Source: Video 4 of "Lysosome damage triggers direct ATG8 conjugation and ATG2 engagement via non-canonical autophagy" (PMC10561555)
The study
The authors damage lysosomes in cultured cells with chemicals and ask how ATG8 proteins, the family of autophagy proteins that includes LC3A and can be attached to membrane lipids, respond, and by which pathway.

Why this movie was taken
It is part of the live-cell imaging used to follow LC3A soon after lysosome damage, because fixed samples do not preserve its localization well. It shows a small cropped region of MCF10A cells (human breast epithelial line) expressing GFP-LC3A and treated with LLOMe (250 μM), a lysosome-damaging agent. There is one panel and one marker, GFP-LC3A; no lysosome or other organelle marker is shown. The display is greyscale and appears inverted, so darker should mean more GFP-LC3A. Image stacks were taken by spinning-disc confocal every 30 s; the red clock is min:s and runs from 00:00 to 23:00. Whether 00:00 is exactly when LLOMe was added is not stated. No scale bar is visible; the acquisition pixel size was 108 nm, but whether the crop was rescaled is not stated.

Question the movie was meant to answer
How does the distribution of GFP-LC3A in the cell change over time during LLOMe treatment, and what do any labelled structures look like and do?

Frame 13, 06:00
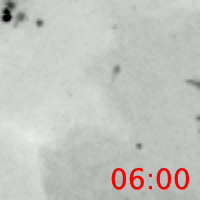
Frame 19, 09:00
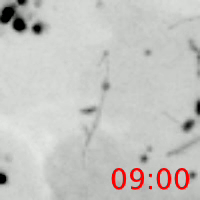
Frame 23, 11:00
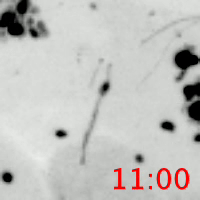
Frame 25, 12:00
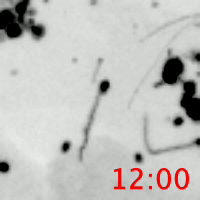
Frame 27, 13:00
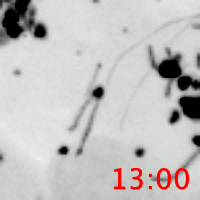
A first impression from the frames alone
Tubulation is uncoupled from the amount of LC3A on the organelle. Frames: the central body already has a tail at 06:00 while its LC3A signal is weak, and the tubule is long by 08:30, before the body strengthens at 10:30-12:00. The upper-left bodies become very LC3A-rich by 09:00 but show almost no tubules until a short one near the edge at 23:00. Inference: dense LC3A is probably neither needed nor sufficient for tubulation. Both could follow damage separately, or a tubulation factor could be unevenly distributed. The tubules may even precede conjugation and only become visible through it.

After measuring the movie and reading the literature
Some lysosome tubules grow before LC3A loading peaks
In three small regions of cells with damaged lysosomes, three or four dimly LC3A-coated lysosomes carried tubules before their coat became dense, so a dense coat is not needed at the start, but the one followed from the beginning already had a faint coat before its tubule, and whether LC3A is needed at all was not tested.

Untested first: whether LC3A attachment is needed for tubules cannot be decided here. That needs an LC3-independent tubule marker in cells unable to conjugate ATG8 to lysosomes.

When lysosomes are damaged, LC3A is attached to their membrane and LC3A-labelled tubules grow from them. The reader saw a dim lysosome grow a tail while a dark cluster next door stayed round, and proposed that tubulation is uncoupled from LC3A amount.

The observation holds. The central body keeps contrast 58-69 from 06:00 to 08:30 while its first tail goes from 19 to 81 pixels; the body then rises from 78 to a clipped 200 by 11:00 while the tail stays at 75-87. The upper-left bodies are largely clipped by 09:00, yet no tubule is detected there until 22:30, and isolated dark bodies are round.

The reader missed the beginning. The body is a faint, tailless dot from 04:00, rising from 20 to 63 before the tail; the authors arrow this dot. A little LC3A came first, and the tip then advanced. So 'tubules precede conjugation' is disfavoured for this body and 'not needed' is unsupported.

A body that bears a tubule while dim occurs in 3 of 3 crops, in 3-4 bodies. In V6 a cluster clipped by 06:00 tubulates only at about 08:00-08:30, later than its dim neighbours at 05:30.

Several measurements go against a general uncoupling. Growth at constant LC3A is seen in 1 of 3 crops; in V5 and V6 growth and loading overlap. A clipped right-hand body has a tail at 06:30. The central body grows a second tail when clipped. Both dense clusters do tubulate late. The field-wide correlation was weak and unreliable. The crops were chosen by the authors, and V3 is the parent of the main movie, not a repeat.

What survives is narrow: in these crops dense LC3A is not needed when a tubule starts, and is not soon followed by one in two clusters. What sets the timing is untested; microtubules are required, as the paper shows with nocodazole, but a role for motors or position is inference.

The source plots the event in Fig. 2E and describes puncta then tubulation; I found no comparison of LC3A amount with tubule timing in what I read. Fig. 3's lipidation-deficient cells are, by its legend, scored for lipidation and puncta; I did not open that image. Related work assigns tubule extension to motor adaptors downstream of LRRK2, and a review puts tubulation downstream of conjugation. This is a modest extension.

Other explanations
1) A little LC3A is required and enough (permissive threshold). For: the one body followed from the start is LC3A-positive about 2 min before its tail; all 3-4 dim bodies were LC3A-positive when tubulating. Against: nothing decisive; but only labelled structures can be seen, so this is biased. About 0.4.
2) Tubules pre-exist and LC3A only reveals them. For: some thin arcs at upper right appear over most of their length at once; paper's tubules are LAMP1-negative, so LC3A is the only view. Against: the central tip advances over 5 frames at steady body and tail contrast, from a tailless LC3A-positive dot. About 0.12 for the central tail, about 0.3 for some arcs.
3) Cell or detection effect in the upper-left arm: different cell, packed, perinuclear, projected, clipped, imperfect detector; short tails do appear late. Against: isolated dark bodies at its edge are round; V6 has both kinds in one crop. About 0.4 as a contributor.
4) Tubulation and LC3A loading rise together after damage with scatter, and the authors' chosen examples exaggerate the order. For: V5 and V6 overlap, second central tail from a clipped body, selected crops. Against: first central tail. About 0.35 as the main story; overlaps with 1.
5) Upper-left bodies are autophagosomes: possible for two spots dark from 00:00, unlikely for the rest. About 0.1.
6) Focus, bleaching or duplicated frames: image stacks; length and intensity of the same object change at different times; no repeated frames. Under 0.05.

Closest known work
PMC10561555 (source; opened): nearest. Same event and same order, puncta then tubule. Left as new: the measured time courses, i.e. first tail grown at constant low LC3A in 1 body, dim bodies with tubules in 3 of 3 crops, and late tubulation of 2 dense clusters.
PMC12459091 (opened at passages): LRRK2-driven lysosomal tubulation after LLOMe; JIP4 and RILPL1 set extension and retraction. Same: tubules negative for lysosome membrane markers, controlled by motor adaptors. Differs: 2 h, U2OS expressing LRRK2, perinuclear clustering promotes JIP4 recruitment; source tubules do not need LRRK2 activity.
PMC11983544 (opened at passages): review placing tubulation downstream of CASM-dependent LRRK2 recruitment; no single-organelle timing in passages read.
PMC11734622 (opened, searched for tubul): only references matched.
PMC13086666 (search abstract only): LC3-positive tubular structures with tributyltin.
Bhattacharya 2023 (TBC1D15-LC3): known only through the source's citation; not opened.

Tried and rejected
First tubule detector missed the visible central tubule and was discarded. Second detector kept for the main crop with partial recall and some false hits. Tile-wise test in V3 of LC3A body area against tubule pixels at nine times: Spearman -0.10 to 0.24, one nominally significant positive value (03:00, p=0.018, before clear tubules); not used, because most tubules in crowded areas are missed. Ranking bodies by brightness after 11:00: rejected, display clipped. 'Tail present when LC3A first arrives': rejected, no clear tail at 04:00-05:30. 'Loading starts only after growth stops' as a general rule: rejected, V5 and V6 overlap and the central body grows a second tail when clipped. Clock overlay masked in detection; no repeated frames.

